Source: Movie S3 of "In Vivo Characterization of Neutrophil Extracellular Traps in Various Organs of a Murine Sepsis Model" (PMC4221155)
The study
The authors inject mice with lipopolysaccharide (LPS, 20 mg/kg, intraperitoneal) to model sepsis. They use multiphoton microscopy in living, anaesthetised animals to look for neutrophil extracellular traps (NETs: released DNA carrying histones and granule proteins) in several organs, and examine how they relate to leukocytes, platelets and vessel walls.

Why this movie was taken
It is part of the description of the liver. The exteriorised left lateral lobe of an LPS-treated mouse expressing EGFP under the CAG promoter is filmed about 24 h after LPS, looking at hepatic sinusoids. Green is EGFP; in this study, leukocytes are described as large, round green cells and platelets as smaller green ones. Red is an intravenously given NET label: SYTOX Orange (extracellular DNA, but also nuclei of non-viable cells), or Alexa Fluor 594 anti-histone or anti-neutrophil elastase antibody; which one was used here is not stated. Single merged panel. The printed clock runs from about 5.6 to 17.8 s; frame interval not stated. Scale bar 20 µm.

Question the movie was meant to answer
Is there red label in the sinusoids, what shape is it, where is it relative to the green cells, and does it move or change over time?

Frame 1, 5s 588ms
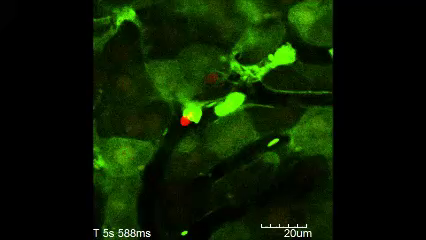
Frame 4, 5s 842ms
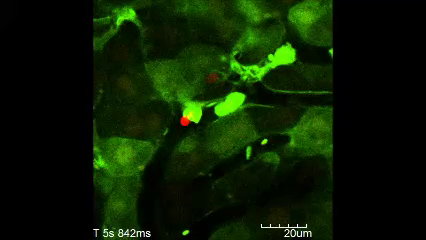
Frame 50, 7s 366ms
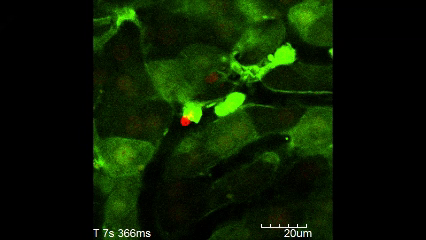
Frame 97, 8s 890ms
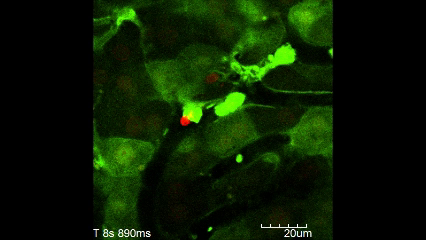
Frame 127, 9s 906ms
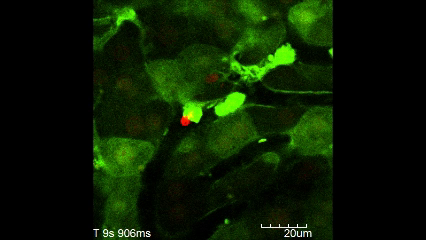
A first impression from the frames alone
Two-part labelled body overlies a leukocyte that keeps its EGFP. Seen: a saturated body about 4 µm across protrudes into the lumen, and a dimmer forked lobe overlies the leukocyte. At the other depth (frames 133-140 and 324-330) the same two parts, about 2.5 µm apart, appear on both excursions. The leukocyte stays strongly EGFP-positive throughout. Known: a ruptured cell should lose soluble EGFP, and impermeant label should not enter an intact cell. Inference: one continuous object may be partly outside and partly within or under a living cell. It could be a lobed nucleus of a dead neutrophil being engulfed, DNA expelled by a cell that stays intact (vital NETosis), or debris stuck on top. The engulfment and expulsion readings would link NET-label signal to a live cell rather than to a free web. Projection through an optical section of limited depth could produce the overlap without internalisation.

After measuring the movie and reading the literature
Red-labelled body has lobe overlapping green leukocyte
In the liver of one septic mouse, a compact red-labelled body stuck to one bright green cell has a second, smaller red part lying over, under or inside that cell, and the film cannot tell released DNA from the nucleus of a dead cell.

What cannot be settled comes first. Whether the label is inside the green cell, whether that cell is alive and what type it is need a z-stack with unclipped channels, cell markers and histone and elastase labels. None exists here. This is one body on one cell, in 49 exposures over 12 s.

What is seen is real. The body is about 5 µm across and clipped. A dimmer lobe overlaps 12-14 µm² of the green cell and is far redder than EGFP alone produces: R 190-235, against at most 125 in the neighbouring bright leukocyte at this depth. It reaches about 2.6 µm beyond the body's edge, too far for compression blur. Nothing grows or detaches, though lobe red falls slightly.

When the focal plane shifts, both parts are present on 2 of 2 excursions, 3.3 and 3.6 µm apart rather than 2.5, and the lobe gains strength relative to the body. An automatic peak finder separated them on only 1 of 2. A notch in the green outline lies beside the top of the body on 2 of 2 excursions and is absent at the main depth. Partial wrapping would produce this, but so would two neighbouring green objects.

The cell keeps strong EGFP, but clipping would hide partial loss. By eye, many hepatocyte-sized nuclei carry faint red; two were measured separately. This suggests SYTOX Orange, since an injected antibody should not outline such nuclei, but there is no unlabelled control. The paper says SYTOX Orange stains nuclei of non-viable cells more often than the antibodies do. In another intravital liver study, SYTOX entered Kupffer cells and hepatocytes without histone or elastase.

The best reading, at about 55%, is compact chromatin of a dead or dying cell held by, or merely lying against, the green cell. Engulfment has precedents: liver macrophages clear dying neutrophils, and neutrophils contain dead neutrophil nuclei in LPS-treated lung. The cell's own dying nucleus, expulsion by a living neutrophil and a small NET remnant remain open.

The full pattern clearly repeats in 0 of 4 other movies. Simpler overlap occurs in 3 of 4, but on a probable platelet cluster in S4 and with linear or bulky label in S2 and S8. The object is published in Figure 2A-ii as a 'spot-like structure anchored to leukocytes', with the lobe visible but undiscussed; the other liver example, Figure 2A-i, shows no obvious lobe. What remains is a caution about this one spot: the film does not distinguish an anchored NET from a dead nucleus.

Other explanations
(1) The green cell's own nucleus, the cell itself being permeable or dying: about 23%. For: two lobes joined by red; dead labelled cells are common ex vivo in Figure S2. Against: strong, steady EGFP for 12 s, though clipping would hide partial loss.
(2) DNA expelled by a living neutrophil (vital NETosis): about 10%. For: red runs from within the cell outline to the lumen; nearest to the authors' 'spot-like NET anchored to a leukocyte'. Against: no strand, no growth in 12 s. Untested: cell type, histone, elastase.
(3) A small NET remnant stuck to a bystander cell: about 10%. Same limits.
(4) Bleed-through, compression or splicing producing the lobe: about 2%; tested and rejected.
Projection of stacked objects is not excluded; it falls within 'lying on or under the cell'.

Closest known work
PMC4221155 (source; opened, figures viewed): same object, published as a spot-like anchored NET. Left undescribed: the lobe, the notch and the depth dependence.
PMC4389265 (nearest outside paper; opened at passages): intravital mouse liver, MRSA. At 4 h two Kupffer cells and a few hepatocytes took up SYTOX Green without overlapping histone or elastase; neutrophils never took it up; three labels advised to call a NET. Same: dye in liver cells that is not a NET. Differs: infection, and no two-part body on a leukocyte.
PMC1716176 (opened at passages): neutrophils containing apoptotic neutrophils or nuclei, almost 50% with phagosomes 24 h after intranasal LPS, by electron microscopy in mouse lung. Differs: lung, fixed tissue.
PMC6868070 (review; opened at passages): hepatic macrophages clear dying neutrophils.
PMC13105093 (preprint; opened at passages): vital NETosis with intact anuclear neutrophils in lung.
PMC10897202 (opened at passages): liver endotoxaemia, three-label NETs, Kupffer cells engulf neutrophil vesicles.
PMC13419584, PMC10445685: search abstracts only.
What is left as new is only a detail of one already published object.

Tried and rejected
Bleed-through: rejected against EGFP-only pixels and the neighbouring leukocyte. Compression spread: rejected from the 1-2 px edge into lumen. Movement or growth: none in 12 s, centroid within about 0.6 px at main depth; the slight fall in lobe red is unexplained (focus or bleaching possible). EGFP exclusion under the lobe (a vacuole or phagosome test): not possible, green is clipped. Automatic peak separation: worked on 1 of 2 excursions only, so fixed masks were used. Failed or discarded: first script (import error) and first averaging crop (wrong region).

